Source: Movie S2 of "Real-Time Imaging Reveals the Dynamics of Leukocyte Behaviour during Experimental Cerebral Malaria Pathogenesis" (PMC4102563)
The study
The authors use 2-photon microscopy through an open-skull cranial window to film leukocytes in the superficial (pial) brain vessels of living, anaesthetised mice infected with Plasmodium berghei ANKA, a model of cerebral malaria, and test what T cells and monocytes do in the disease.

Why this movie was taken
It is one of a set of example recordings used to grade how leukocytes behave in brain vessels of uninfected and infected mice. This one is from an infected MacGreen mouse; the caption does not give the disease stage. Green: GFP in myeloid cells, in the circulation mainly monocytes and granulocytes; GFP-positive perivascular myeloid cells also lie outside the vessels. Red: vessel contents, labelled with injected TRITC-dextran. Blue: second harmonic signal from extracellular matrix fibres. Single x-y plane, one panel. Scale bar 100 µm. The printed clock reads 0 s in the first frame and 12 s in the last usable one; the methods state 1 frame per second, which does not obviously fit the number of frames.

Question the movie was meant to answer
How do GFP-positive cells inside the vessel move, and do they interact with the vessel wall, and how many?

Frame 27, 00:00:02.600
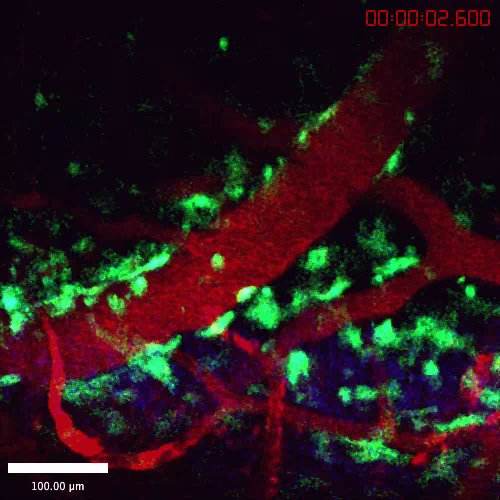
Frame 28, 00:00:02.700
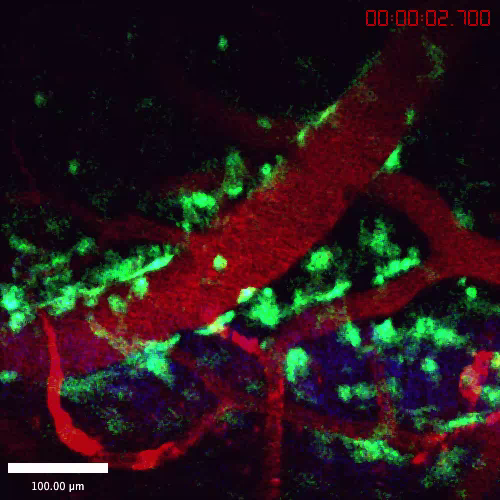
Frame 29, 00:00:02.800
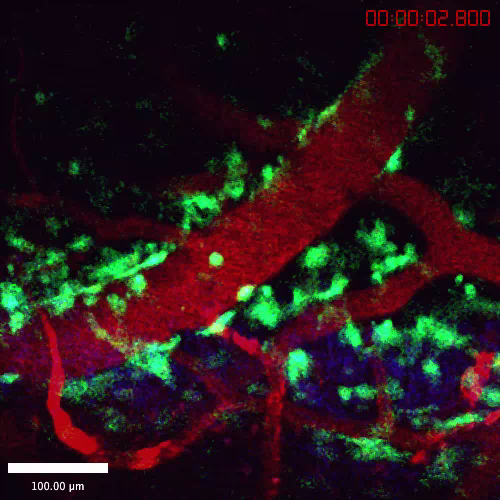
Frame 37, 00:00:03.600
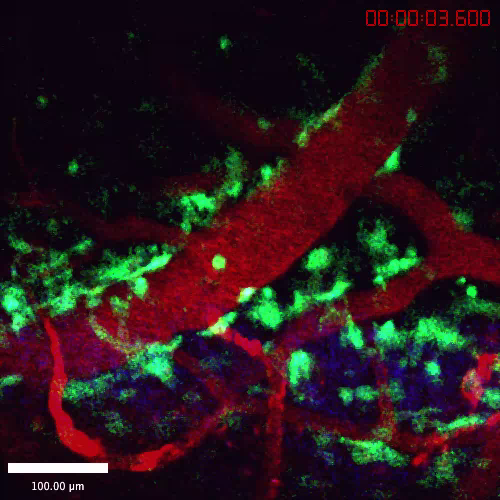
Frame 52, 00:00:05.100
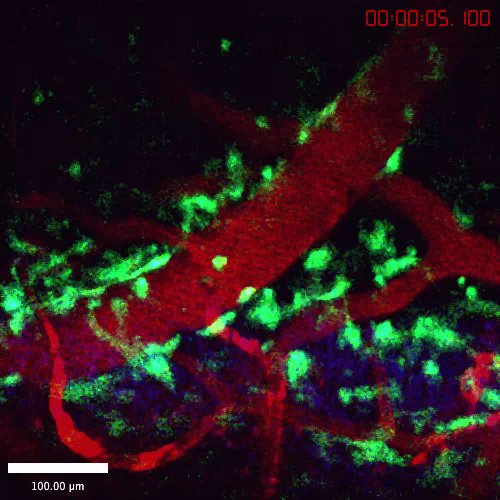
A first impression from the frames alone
Two bodies leave the wall row together and travel across the vessel, not along the flow. Seen: at the start both bodies sit against the side-wall row. By 9-12 s both lie clear of it, about 10-13 µm closer to the marginal macrophage when measured from the third oval cell, which stays put; this is my rough contact-sheet estimate. They keep nearly the same spacing from each other. Note 18 credited only one body with this move. The path runs around the vessel circumference, across the flow shown by the rolling cells. Inference: drag alone should push a cell downstream, so crossing the flow suggests active crawling, guidance by the macrophage process beneath, or a shortening fork that pulls its two tips together. Established: patrolling monocytes can crawl across or against flow. The parallel motion favours one shared cause, such as retraction, local wall deformation or slow focal drift along a curved wall, over two independent crawlers.

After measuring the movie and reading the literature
Two stuck blood cells may creep across flow
In one movie, two immune cells scored as stuck to a brain vessel wall in a malaria-infected mouse shift slowly sideways, across the blood flow, by less than one cell width in about two minutes, probably by the already known behaviour of crawling.

The decisive tests are missing: there is one focal plane, no endothelial label and no lineage marker, so a local tilt of the wall cannot be excluded. With that said first, two of two rounded GFP-positive bodies beside the forked process do shift toward the macrophage at the lower vessel margin.

Against the third oval, a row cell and the fork arm, body 1 moves about 8 px and body 2 about 9 px, mostly across the vessel. Body 2 has the largest residual of 62 tracked cells, 8.7 px against a 95th percentile of 2.8; body 1 was not tested that way. The gap behind body 1 opens, but body 2 is off the wall line from frame 1.

The film has 121 unique frames, then repeats. Focus jumps at frames 19-28, and the fork's apparent growth is optical. That step moved both bodies with the third oval to within 1 px, and about 6 px of relative travel came afterwards, while the fibre signal and left-arm brightness were stable. Several results speak the other way: tissue keeps warping, capillaries slide about 4 px, body positions correlate with focus proxies and capillary shift, one wall cell elsewhere moves 6.6 px, and features in the uninfected movie reach about 10 px under a simpler correction. I therefore give crawling about 60% and focus or wall tilt about 30%.

The printed clock is probably tenfold fast: the paper states one frame per second, which fits rolling cells. The movie bar and the bar in Fig 2E disagree. Net speed is 2.4-4.5 µm/min.

Fork retraction is poorly supported: the left arm stays with the tissue. Body 2 changes shape as a crawler might, though fork signal may contribute. In S12, three intravascular cells creep along the vessel, but not across it beside a fork. Guidance by the macrophage process is untested.

The paper marks both bodies with compact tracks, and its 30-second rule could count slow creepers as adherent. The passages read do not report crawling. The nearest opened paper already shows myeloid cells patrolling brain vessels in this malaria model, and perpendicular crawling is reviewed. What is left is a measured sideways shift of two cells in one vessel: a probable case of known behaviour, of low interest.

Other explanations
1. Focus drift on a curved wall, or local wall tilt: about 30%. For: every item under 'against' above; a real focus jump at frames 19-28 moved the SHG centroid 6-9 px. Against: the focus step (frames 23-25 to 28-33) moved both bodies with the third oval to within 1 px; about 6 px of relative motion came after frame 30, with SHG centroid constant within about 1 px, SHG tile match 0.969 versus 0.963-0.975 within blocks and 0.952 across the jump, and left-arm brightness flat. These SHG tiles lie away from the bodies, so a tilt of this wall alone is not excluded.
2. Passive slip under drag or contact with rolling cells: about 5%. For: a rolling cell passes at frames 6-7. Against: gradual motion, mainly across flow.
3. Shortening fork pulling both tips: about 3%. For: parallel motion. Against: left-arm texture stays with tissue at correlation 0.98-0.99; right arm weaker, 0.92 at the end.
4. Guidance by the macrophage process: about 2-3%, an added cause of crawling. Only co-location supports it; untested.

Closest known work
Nearest: PMC5131904, opened (passages): two-photon imaging in the same malaria model shows myelomonocytic cells patrolling the lumen of brain vessels. Same: disease, tissue, luminal myeloid motility. Differs: LysM-GFP, thinned skull, no cross-flow measurement in passages read. Left as new: only a measured cross-flow component in 2 cells scored as attached in one pial vessel.
PMC5742122, opened (passages): review stating that patrolling monocytes and crawling neutrophils show upstream and perpendicular motion. Same: cross-flow crawling. Differs: other vascular beds, mainly Ly6C-low cells.
PMC5332504, opened (passages): CX3CR1-GFP monocytes crawl in spinal cord vessels in EAE, about 20-35% against flow. Differs: disease, cord, reporter.
PMC3539661, opened (passages): same group's protocol; warns of z drift, images every 1 s, 500 x 500 µm full field, which leaves the scale unresolved.
PMC9672103, abstract only: neutrophils move along pericyte processes outside the endothelium toward mast cells; a lead, not a match.

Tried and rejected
Whole-frame phase correlation gave shifts under 1 px, hiding local warping. Peak-centroid tracking of body 1 jumped to the wall line, and of the stalk dot to the oval; discarded. Correlation with focus proxies does not separate causes because all are slow trends; it is counted against crawling. The contaminated wall-line tile was not used as reference. Large arrows in the moving lumen are flow noise. Frames 122-192 excluded as replay. S3 tracking failed for 35 of 40 objects.

